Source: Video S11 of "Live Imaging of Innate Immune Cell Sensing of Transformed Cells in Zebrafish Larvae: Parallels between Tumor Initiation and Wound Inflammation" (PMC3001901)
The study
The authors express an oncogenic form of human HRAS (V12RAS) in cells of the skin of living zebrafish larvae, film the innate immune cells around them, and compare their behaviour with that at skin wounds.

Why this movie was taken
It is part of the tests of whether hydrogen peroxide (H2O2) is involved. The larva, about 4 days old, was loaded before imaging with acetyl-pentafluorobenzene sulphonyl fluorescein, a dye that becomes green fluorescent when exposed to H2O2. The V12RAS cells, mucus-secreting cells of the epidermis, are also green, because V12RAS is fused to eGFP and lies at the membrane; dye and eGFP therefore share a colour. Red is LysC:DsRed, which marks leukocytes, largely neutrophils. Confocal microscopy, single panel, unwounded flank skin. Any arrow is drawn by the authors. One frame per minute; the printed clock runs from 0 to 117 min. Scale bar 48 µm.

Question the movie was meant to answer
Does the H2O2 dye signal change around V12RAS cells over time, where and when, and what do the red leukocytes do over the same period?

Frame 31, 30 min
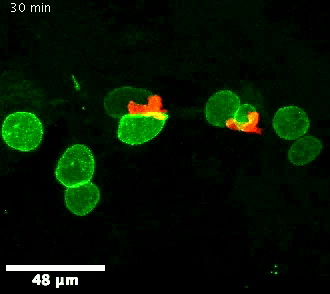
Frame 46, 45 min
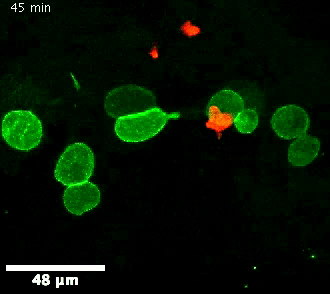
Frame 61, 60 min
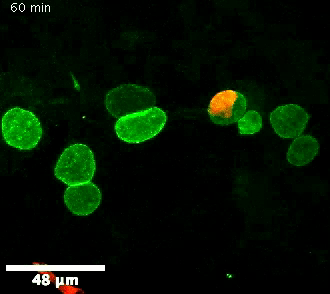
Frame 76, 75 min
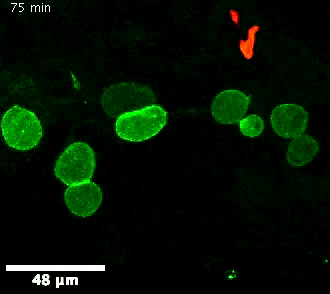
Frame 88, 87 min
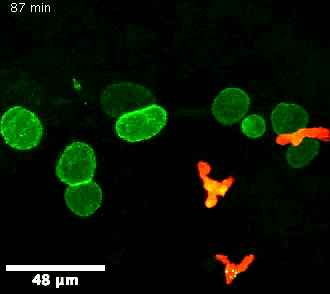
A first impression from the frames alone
Two touching V12RAS cells come apart after leukocytes lie along and around their contact. Seen: the pair is steady with a broad, partly bright contact until about 18 min. At 20 min a leukocyte lies exactly along that contact, and others wrap the small cell at 22-33 min. The small cell swings around its partner, the contact shrinks to a point by about 75 min, and a narrow gap shows by 87 min. The bright contact patch fades as the cells part. The other pairs stay joined, although the rightmost pair is also visited often, which argues against contact number alone. Inference: leukocytes may wedge or loosen the junction, or the small RAS cell may be detaching by itself, perhaps as a step toward extrusion.

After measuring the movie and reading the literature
Two touching pre-cancer skin cells drift apart
In one of the four touching pairs of Ras-expressing skin cells in this film, the two cells first shift closer before any labelled white blood cell reaches them, then pivot and separate over about an hour and a half, at a pace that does not follow the minutes of white-blood-cell contact; the cause is untested.

What cannot be shown comes first: this is one parting pair in one film, as a flat projection, with skin cells unlabelled and only LysC+ leukocytes red. Cause is untested.

The parting itself is real. One of four touching pairs in S11 comes apart: its centres go from 11.2 to 15.4 um, the line joining them turns about 40 degrees, and a broad interface becomes a point and then a thin gap. Relative movement rules out whole-field drift.

Two parts of the first account fail. The pair is not steady until leukocytes arrive: at frames 10-19 the distance falls 1.2 um and the pair turns about 6 degrees, before red signal reaches the small cell at frame 20. The large cell's left edge, on the side away from the dye haze, shows the shift; the small cell's lower edge agrees but may be biased by brightening. And the bright patch does not fade: it stays on one pole of the small cell after separation while reference cells dim.

Do leukocytes drive it? Evidence points both ways. Against: after frame 19 the distance grows 0.051 um per minute with contact and 0.052 without, with no difference beyond shifted timings; the rightmost pair had leukocytes at its contact in 20 frames, against 26 here, and stayed joined, widening by only about 2 px up to frame 93 where its fit fails. For: the fastest turning falls in frames 19-39, with 11 contact minutes, and a second pair, in S5A, steady for about 50 frames, opens within minutes of a leukocyte visit, although its cells change size and brightness then. The timing test allows no lag, so a delayed trigger remains possible. No clear parting was seen by eye in S12B and D or S3C, an untracked check.

My reading, at about 45%, is a slow rearrangement that begins before LysC+ contact and is not paced by it. I had favoured cells closing on the dye-positive patch; the count weakens that. Of the five nearest cells two move towards it and three away, and one of the two moves with its neighbour as if by drift. A contracting or lost skin cell there is inference only. Sliding at different depths is less likely, because the authors' tilted stills show the pair abutting. Extrusion is unlikely, since the small cell keeps size and brightness.

The source paper reports the pulse and recruitment at this very pair in Figure 6B-D and Video S11, but its stills stop before the parting. Of papers opened, PMC6581915 and PMC4221567 cover immune entry and EMT around Ras cells, not this sequence. Depth stacks with all skin cells outlined, with and without leukocytes, would decide.

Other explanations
1. Leukocyte contact triggers or loosens the junction (about 25%). For: 2 of 2 parting pairs (S11 A-B, S5A) had a visit before most of the parting. S5A is steady at about 15-16 px to frame 52, is touched at about frames 46-51, is 16.0 px at 54 and 20.3 at 58, then about 25 px by 86-104 (about 9.5 to 16 um). In S11 the leukocyte lies over the contact at 20-26 and turning is fastest in 19-39. Against: first movement precedes LysC+ contact; no same-minute rate difference; C-D visited in 20 frames without parting. In S5A both cells enlarge and the upper dims 55 to 31 between frames 52 and 56, so depth or shape change is mixed in. Projection cannot show insertion between cells.
2. Cells overlapping at different depths that slide (about 15%). For: projection; fitted outlines overlap about 7 px at the start. Against: the authors' tilted 3D stills of this pair show them abutting, though a still rendering is not decisive.
3. Autonomous movement or loosening of B (about 13%). For: B moves furthest. Against: A moves early too. Not separable from the best reading without outlines of neighbours.
4. Extrusion of B (about 2%). Against: radius about 12 px, brightness and focus kept to the end.
Whole-field drift does not explain a change in A-B relative position; the other cells share a drift of a few pixels.

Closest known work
Nearest opened: PMC3001901 (source; passages and Figure 6): same pair, pulse and leukocyte arrival. Left as new: the pre-contact approach, the pivot and the parting of this one pair, without a cause.
PMC6581915 (opened, passages): kita:RAS goblet cells lying in the basal layer, disturbing the superficial layer; immune cells breach the basement membrane. Differs: matrix crossing; passages read do not describe parting of transformed pairs.
PMC4221567 (opened; one passage returned, plus abstract): HRasV12 epidermis, EMT and neutrophil infiltration; tissue-level link, not timing at a contact. EMT-like loosening of Ras cells is a known kind of change that could cover this case.
Abstract only, not opened: PMC5067913 (neutrophil elastase cleaves E-cadherin, lung), PMC6224566 and PMC5665469 (extrusion in zebrafish epithelia), PMC3629559 (calcium flash, DUOX and H2O2 at wounds).

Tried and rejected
Low-threshold two-ellipse fits: haze inflates B at frames 12-25 and C merges with B after frame 93; replaced by a fixed-size edge tracker and haze-free edges. 'Any' contact counts for E-F and G-H were contaminated by speckle and not used. Tracker failures at frames 23-25 and 48 handled by masking and median filtering. General convergence on the haze was tested and not supported. Bright patch as contact or overlap signal rejected. Frame 12 carries the authors' arrow, so its high fit error is ignored. Not done: a lagged timing test, tracking of pairs in S12 and S3, per-minute check of S12 leukocyte contacts.

